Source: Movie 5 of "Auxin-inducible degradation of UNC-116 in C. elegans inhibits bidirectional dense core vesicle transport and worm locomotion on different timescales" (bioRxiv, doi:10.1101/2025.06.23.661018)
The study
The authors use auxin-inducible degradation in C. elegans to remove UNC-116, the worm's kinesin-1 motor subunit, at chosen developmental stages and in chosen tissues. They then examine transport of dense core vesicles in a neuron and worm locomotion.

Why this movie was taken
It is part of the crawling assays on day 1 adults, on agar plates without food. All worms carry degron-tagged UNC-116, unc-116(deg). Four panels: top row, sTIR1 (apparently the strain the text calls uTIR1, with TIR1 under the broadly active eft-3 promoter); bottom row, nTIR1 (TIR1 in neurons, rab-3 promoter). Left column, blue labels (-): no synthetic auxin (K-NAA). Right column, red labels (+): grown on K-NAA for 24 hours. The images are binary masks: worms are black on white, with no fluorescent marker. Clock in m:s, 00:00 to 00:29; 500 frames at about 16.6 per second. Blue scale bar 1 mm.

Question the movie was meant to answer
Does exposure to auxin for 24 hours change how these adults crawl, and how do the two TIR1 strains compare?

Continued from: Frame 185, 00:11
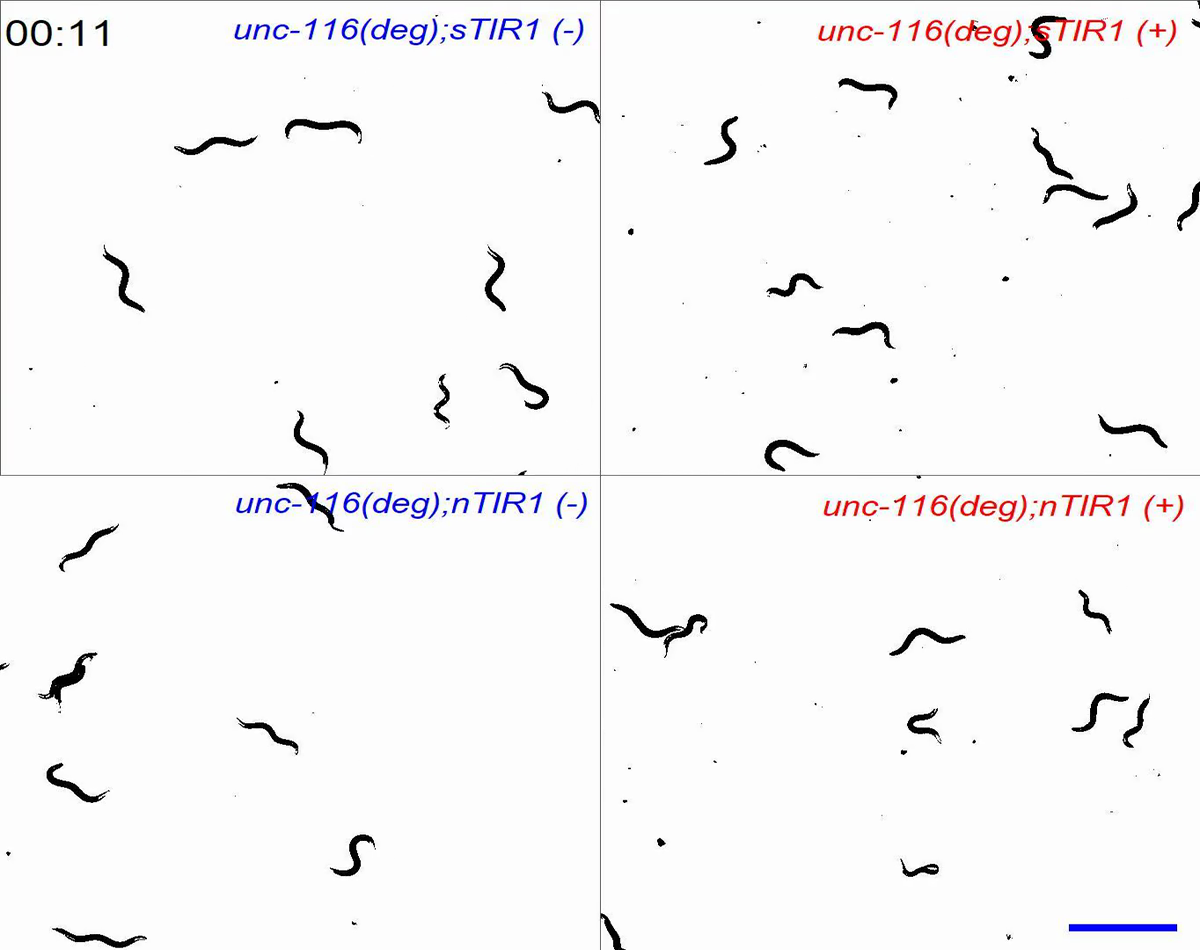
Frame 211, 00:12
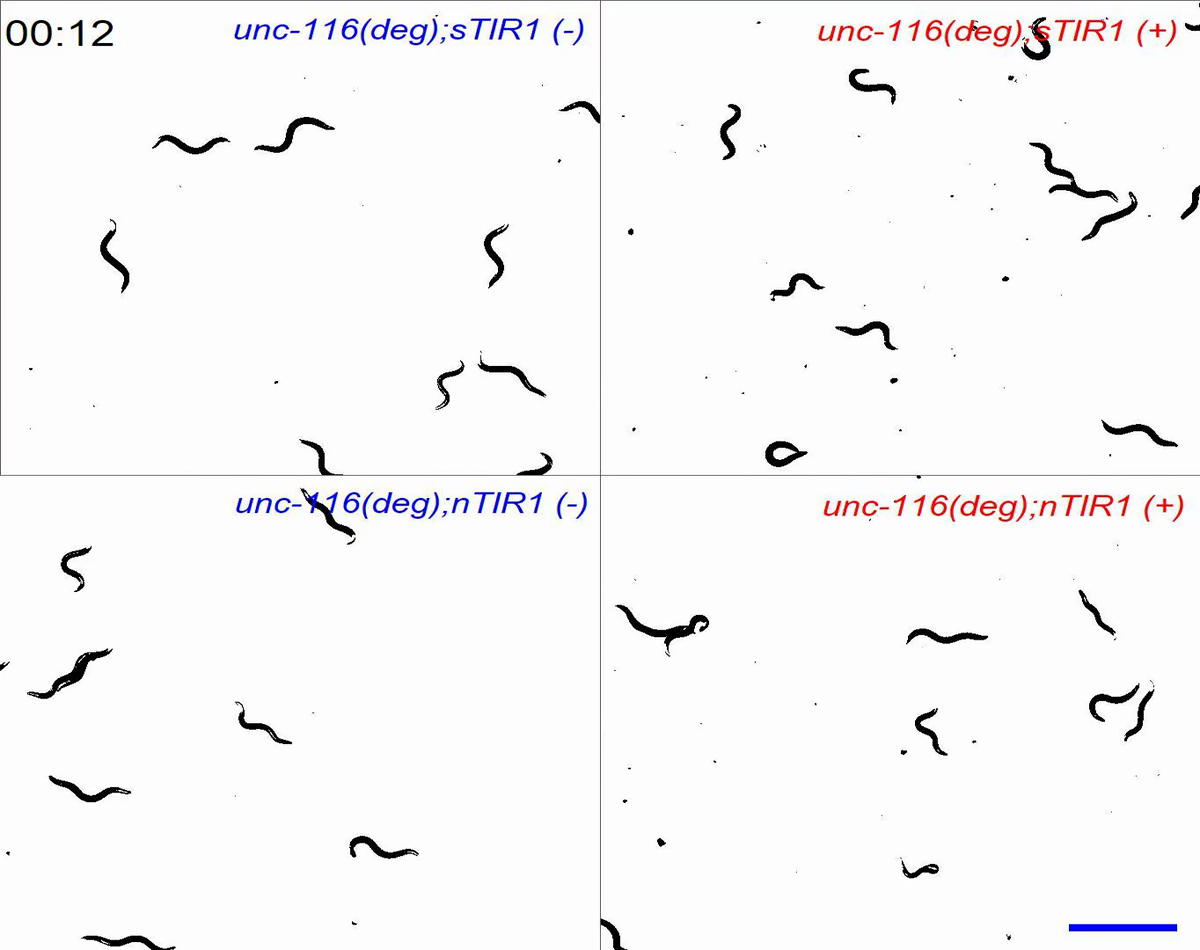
Untreated worms keep feeding bends along the body: in one sTIR1 worm the leading end dips, then levels out as the new bend passes back and the animal advances nearly 0.3 mm. Most of its siblings cover about 0.2-0.25 mm. In untreated nTIR1, an S-shaped worm unfolds and travels about 0.23 mm, another crawls similarly far, one curls into a C, and the piled pair extends along a shared line as the two slide past each other.

A treated sTIR1 worm closes its C into a complete loop within about a second, with little travel, and another rolls one end of its body into a hook. Neuromuscular junctions can therefore still drive strong contraction, so weak output alone cannot explain poor travel in every treated worm. Faulty alternation or propagation after UNC-116 loss is possible, but so is an ordinary omega turn. The small S stays fixed. Among treated nTIR1 worms, one advances about 0.2 mm, while the U opens into an S almost in place and the small worm keeps its loop.

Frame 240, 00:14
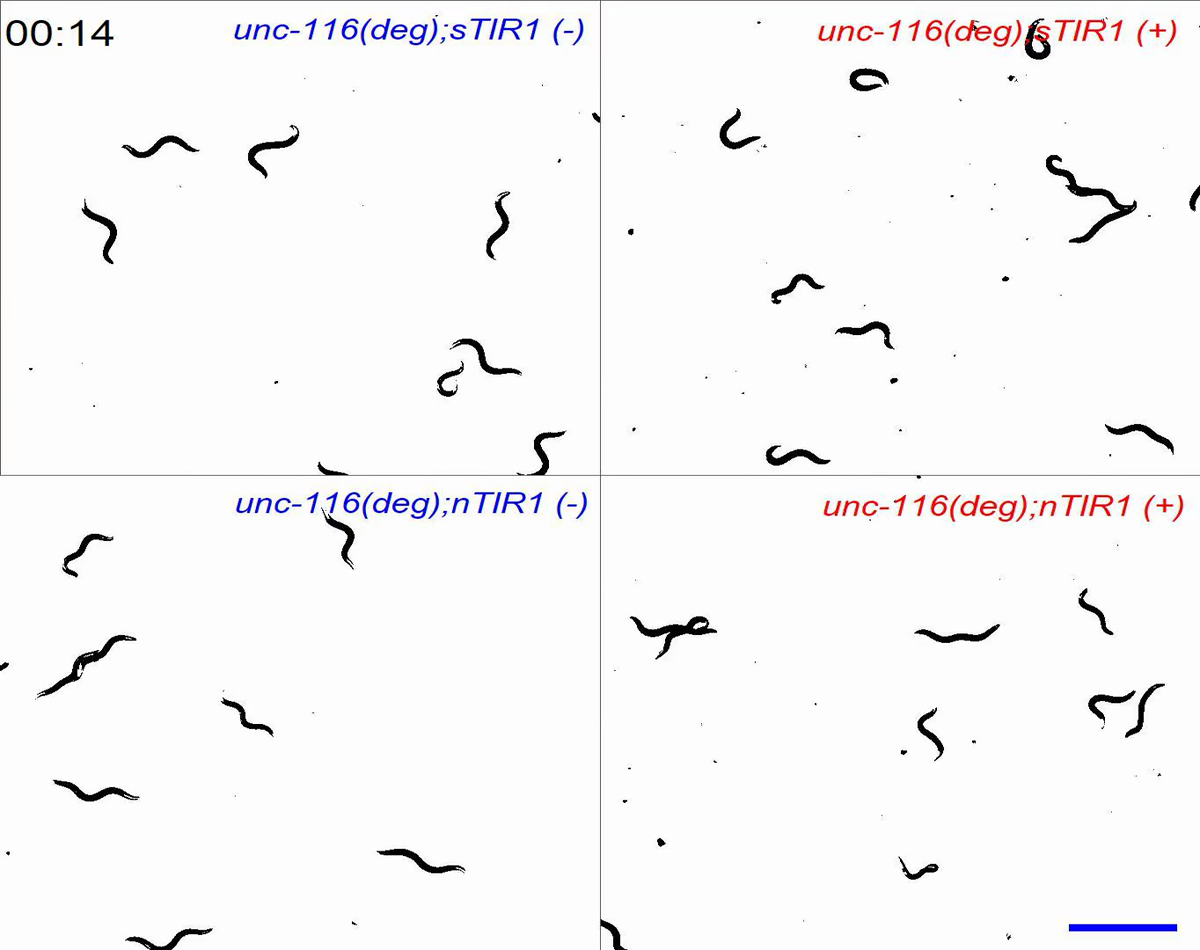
Treated sTIR1 worms can reverse a strong one-sided contraction: the one that closed into a loop at 00:12 opens into a shallow wave with a hooked end, in under two seconds and almost in place. This fits an omega turn or similar manoeuvre better than a stuck contraction, so it weakens the case for faulty alternation in that worm. Meanwhile a hooked sibling closes into a loop and an S-shaped one folds into a C, again with little travel. Repeated deep bending without a run suggests that muscles still respond while propagation or the switch to sustained crawling falters, perhaps through UNC-116 loss. The small S and a neighbour stay fixed.

Treated nTIR1 worms make smaller changes. One exchanges its bend while advancing only about 0.1 mm, another slides similarly far across its neighbour, and the coiled worm moves its free end again.

Most untreated sTIR1 worms gain 0.25-0.3 mm as bends pass along them, though one hooks in place. In untreated nTIR1, a hooked worm unfolds and travels over 0.3 mm, while another hardly advances.

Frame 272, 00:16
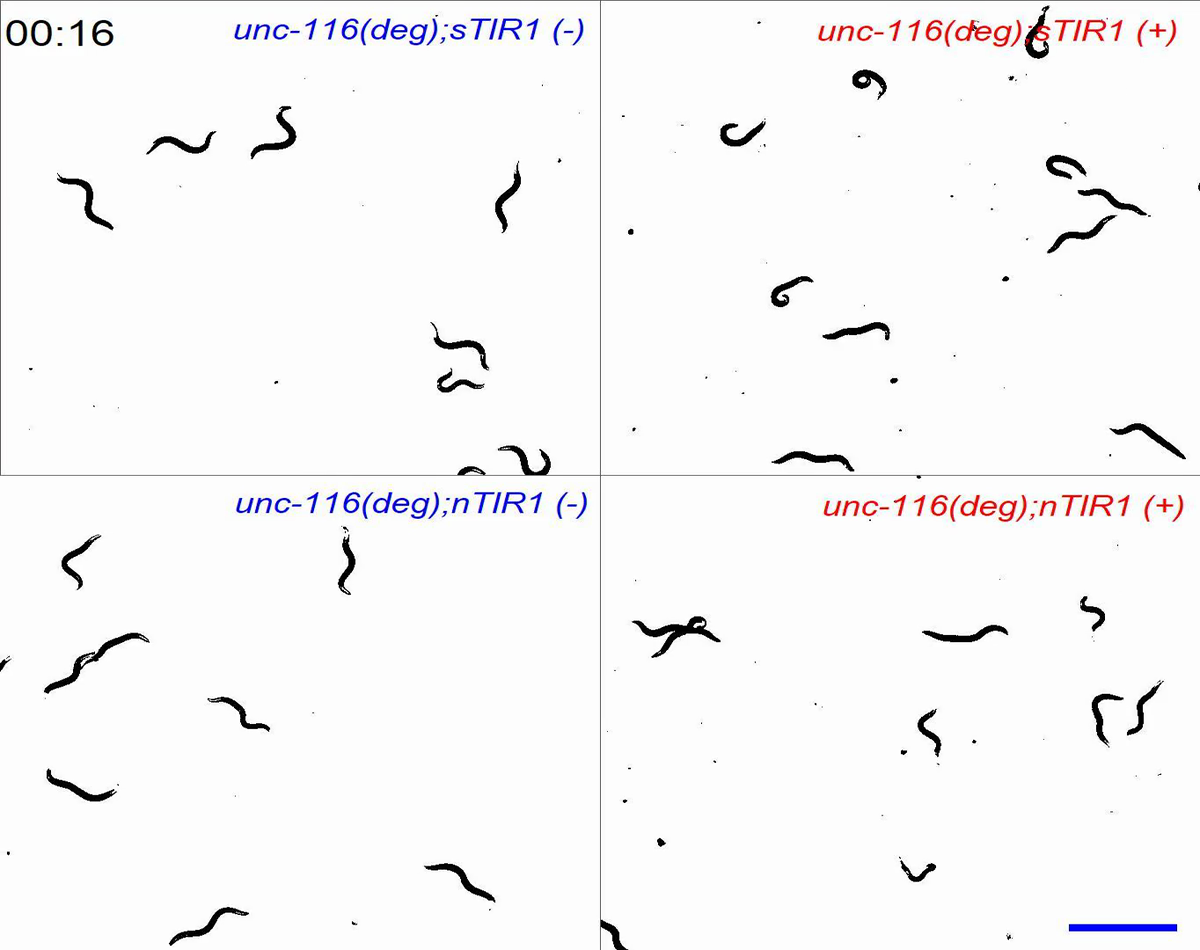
Treated sTIR1 worms are still spending contraction on curling more than on travel. The one that looped at 00:14 winds tighter, and two siblings roll an end into a coil or fold into a hook. One of these is the small S that had held its shape since 00:00, so its stillness was a long pause, not permanent arrest. The worm that had reopened by 00:14 now straightens its hooked end and gains about 0.2 mm, and three touching worms separate as one backs or crawls away. Waves therefore survive K-NAA, but are seldom sustained.

Treated nTIR1 worms mostly shift 0.1 mm or less. The small worm's long-held loop opens into a V, so that contraction too could be released. An S folds into a hook, another S does not change, and a different worm, lying against its neighbour, now holds its once merely hooked end as a closed loop.

Untreated sTIR1 worms gain about 0.2-0.3 mm, and one curled worm unwinds. Two untreated nTIR1 worms run about 0.4 mm and one nearly 0.3 mm, while others gain 0.1-0.15 mm. Treated nTIR1 worms show no such runs here, which could reflect neuronal UNC-116 loss or pausing.

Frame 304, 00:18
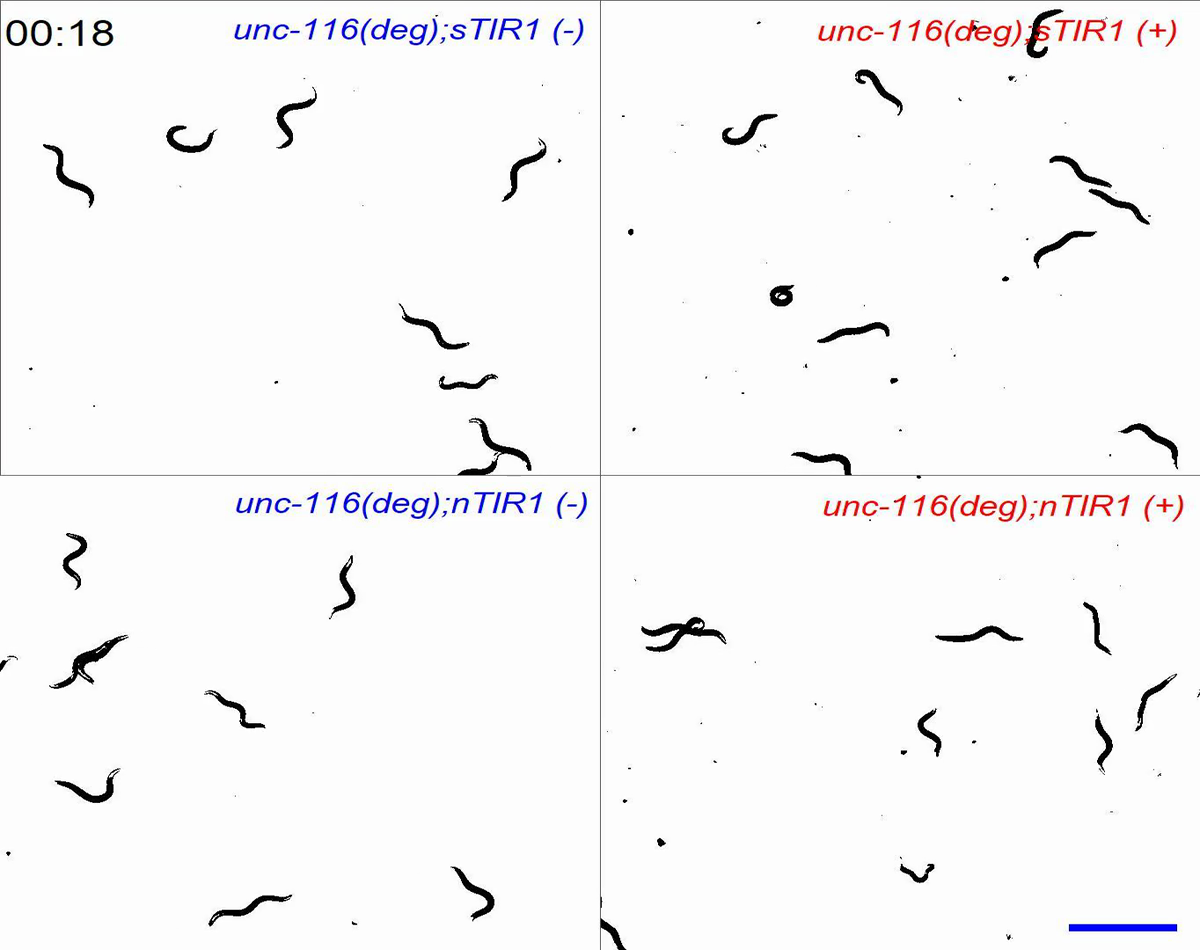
Treated sTIR1 worms are now releasing many of the deep curls noted at 00:16: the looped worm at the top edge opens into a C, a coiled one extends from its hook, and two others unfold into S shapes. One sibling meanwhile winds a hook into a complete ring. Muscle can therefore contract hard and relax again after K-NAA, so weak force alone is a poor explanation. Opening yields little travel, and only a couple gain about 0.2 mm, which fits trouble sustaining a wave, possibly from UNC-116 loss.

In treated nTIR1, two hooked worms straighten, one shifting about 0.15 mm and the other running nearly 0.3 mm clear of its neighbour. Two more gain about 0.12 mm, but one S-shaped worm stays fixed and the looped worm under its neighbour keeps its loop.

Most untreated sTIR1 worms gain 0.2-0.3 mm, although one curls into a C in place, so curling itself is normal. Among untreated nTIR1 worms, one runs about 0.4 mm and two about 0.2 mm, while the rest reshape or overlap a neighbour. Apart from that one run, treated and untreated nTIR1 worms travel similar distances in this interval.

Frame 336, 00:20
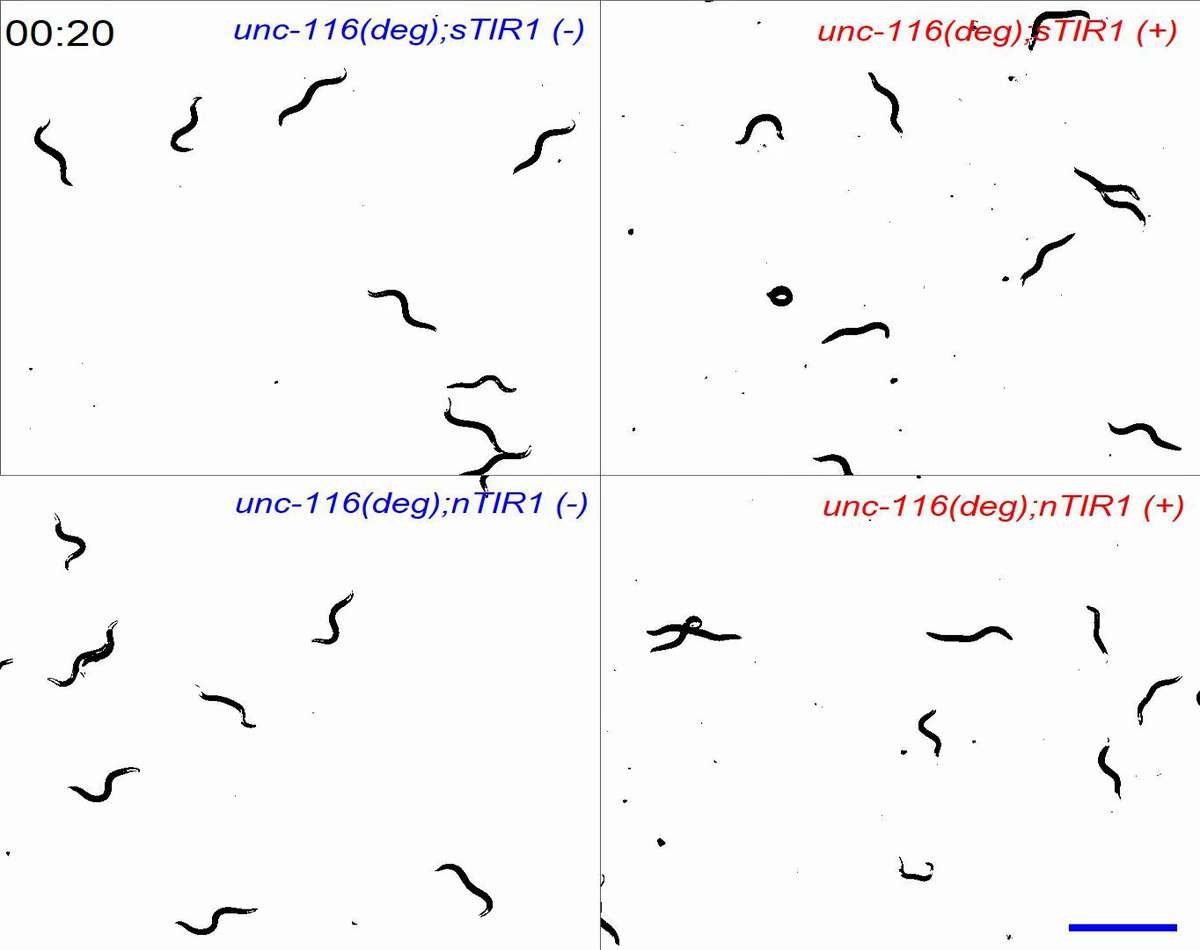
Untreated sTIR1 worms are resolving turns back into crawling: the one that curled into a C at 00:18 swings that bend out into an S. Most siblings gain about 0.25-0.35 mm as bends pass along them. A similarly timed curl in a treated sTIR1 worm does not resolve, and its ring stays closed throughout. The treated worm may be slow to release one-sided contraction, perhaps through poor synaptic supply after UNC-116 loss, but turns vary in length and other treated worms do uncurl: one straightens its hook into an S while gaining about 0.17 mm. One crawls roughly 0.25 mm onto its neighbour.

One treated nTIR1 worm shifts its bends and runs about 0.26 mm, close to the best untreated siblings (about 0.3 mm). The motor circuit can therefore still drive full waves after K-NAA; such runs are simply rarer. The others shift 0.1 mm or less, one S-shaped worm still fixed and another still looped, while several untreated nTIR1 worms also gain only 0.1-0.15 mm.

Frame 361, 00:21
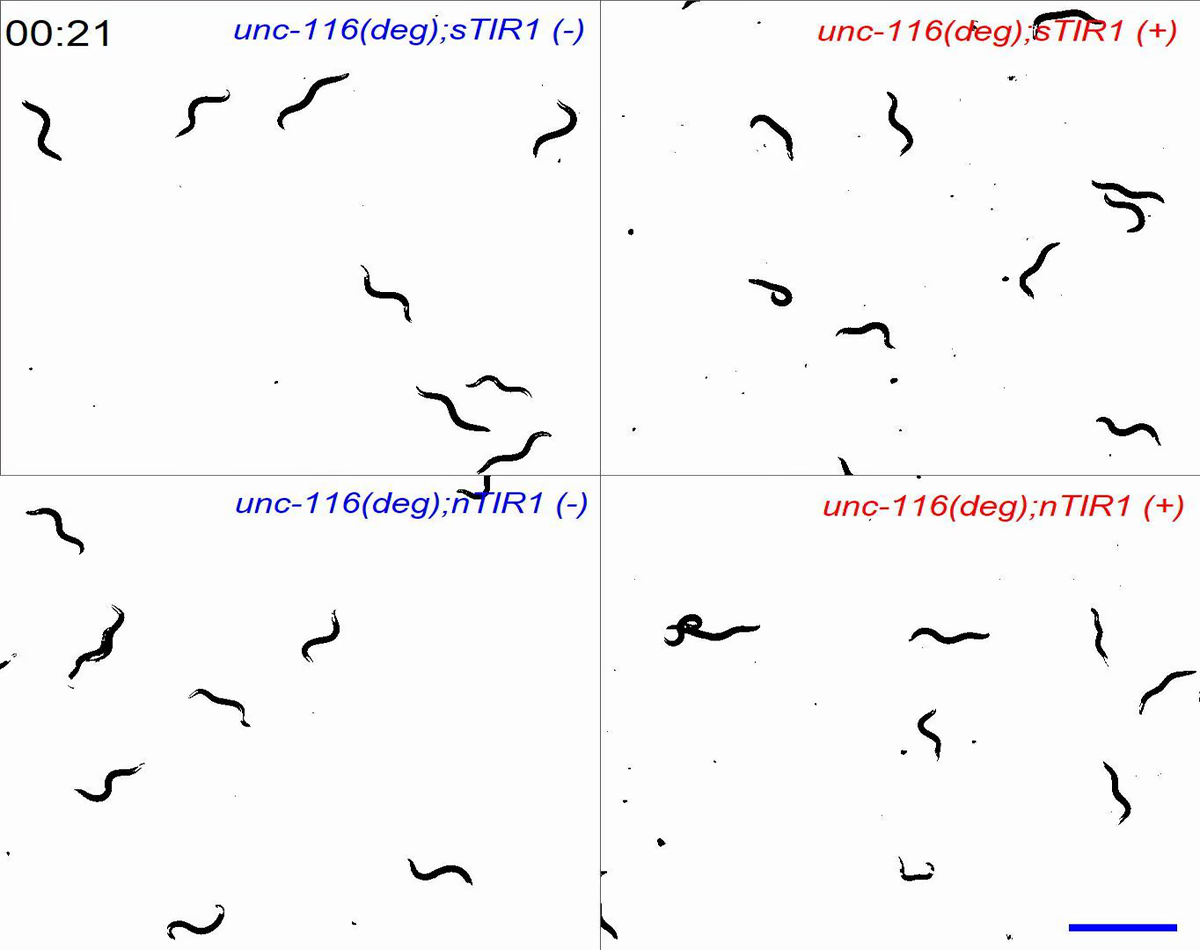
The ringed sTIR1 worm on K-NAA now releases its one-sided contraction: one end slides out of the ring in well under a second, after about three seconds closed, leaving a hook that then changes little. Other treated sTIR1 worms also pass bends along. One gains about 0.23 mm, three gain about 0.15 mm, and of the overlapping pair one slides ahead while the other curls into a hook, so contraction, relaxation and some propagation survive.

Treated nTIR1 worms are split more sharply. Three travel about 0.2 mm, one of them sliding past the coiled animal, which keeps its loop in place and only draws in its free end. An S-shaped and a U-shaped worm hold their posture. Uneven UNC-116 depletion or pausing could explain this.

Most untreated sTIR1 worms gain about 0.2 mm, yet one hardly moves. Untreated nTIR1 worms range from about 0.05 to 0.3 mm, so individuals overlap with treated ones, and the difference lies in how many animals run: four of six gain about 0.2 mm or more.

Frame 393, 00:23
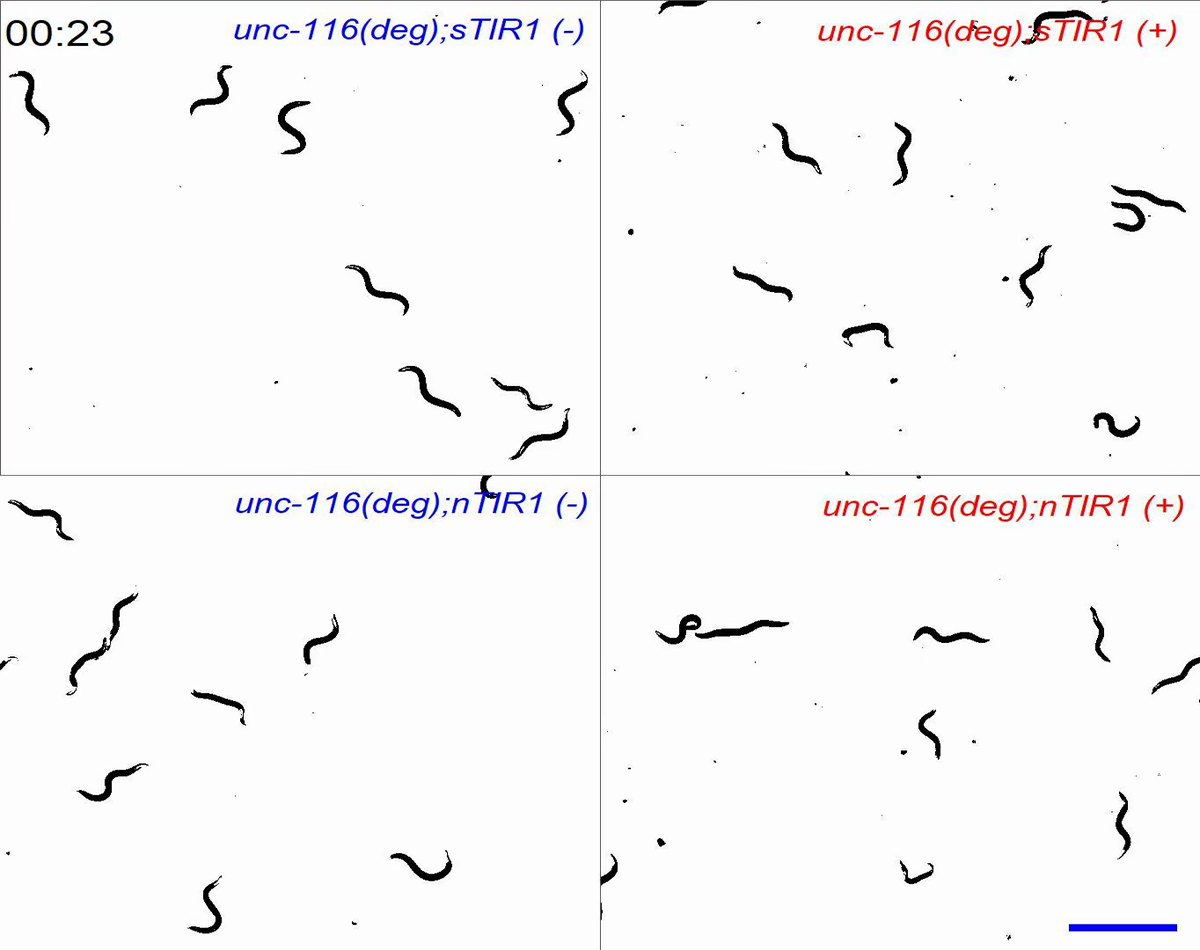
The ringed sTIR1 worm on K-NAA has now completed its release: its hook unwinds smoothly into an almost straight body. It needed about three seconds to go from ring to straight after a similar time closed, so this was a held turn rather than failed relaxation, although it still yields only about 0.14 mm of travel. Two treated siblings carry bends along at untreated pace, 0.25-0.28 mm each, one of them opening from a hook into an S, while another slides about 0.2 mm past a tightly C-bent neighbour. The rest curl or reshape in place, whereas seven of eight untreated sTIR1 worms gain about 0.22-0.32 mm.

In treated nTIR1, one worm runs about 0.3 mm and two gain about 0.2 mm, one of them clearing the coiled animal; the others stay put. Untreated nTIR1 worms do no better in this interval: three reach about 0.15-0.2 mm as they bend, and three barely move. The two nTIR1 groups are therefore not separable here. Pausing, strain background or auxin-independent degradation could explain those slow controls.

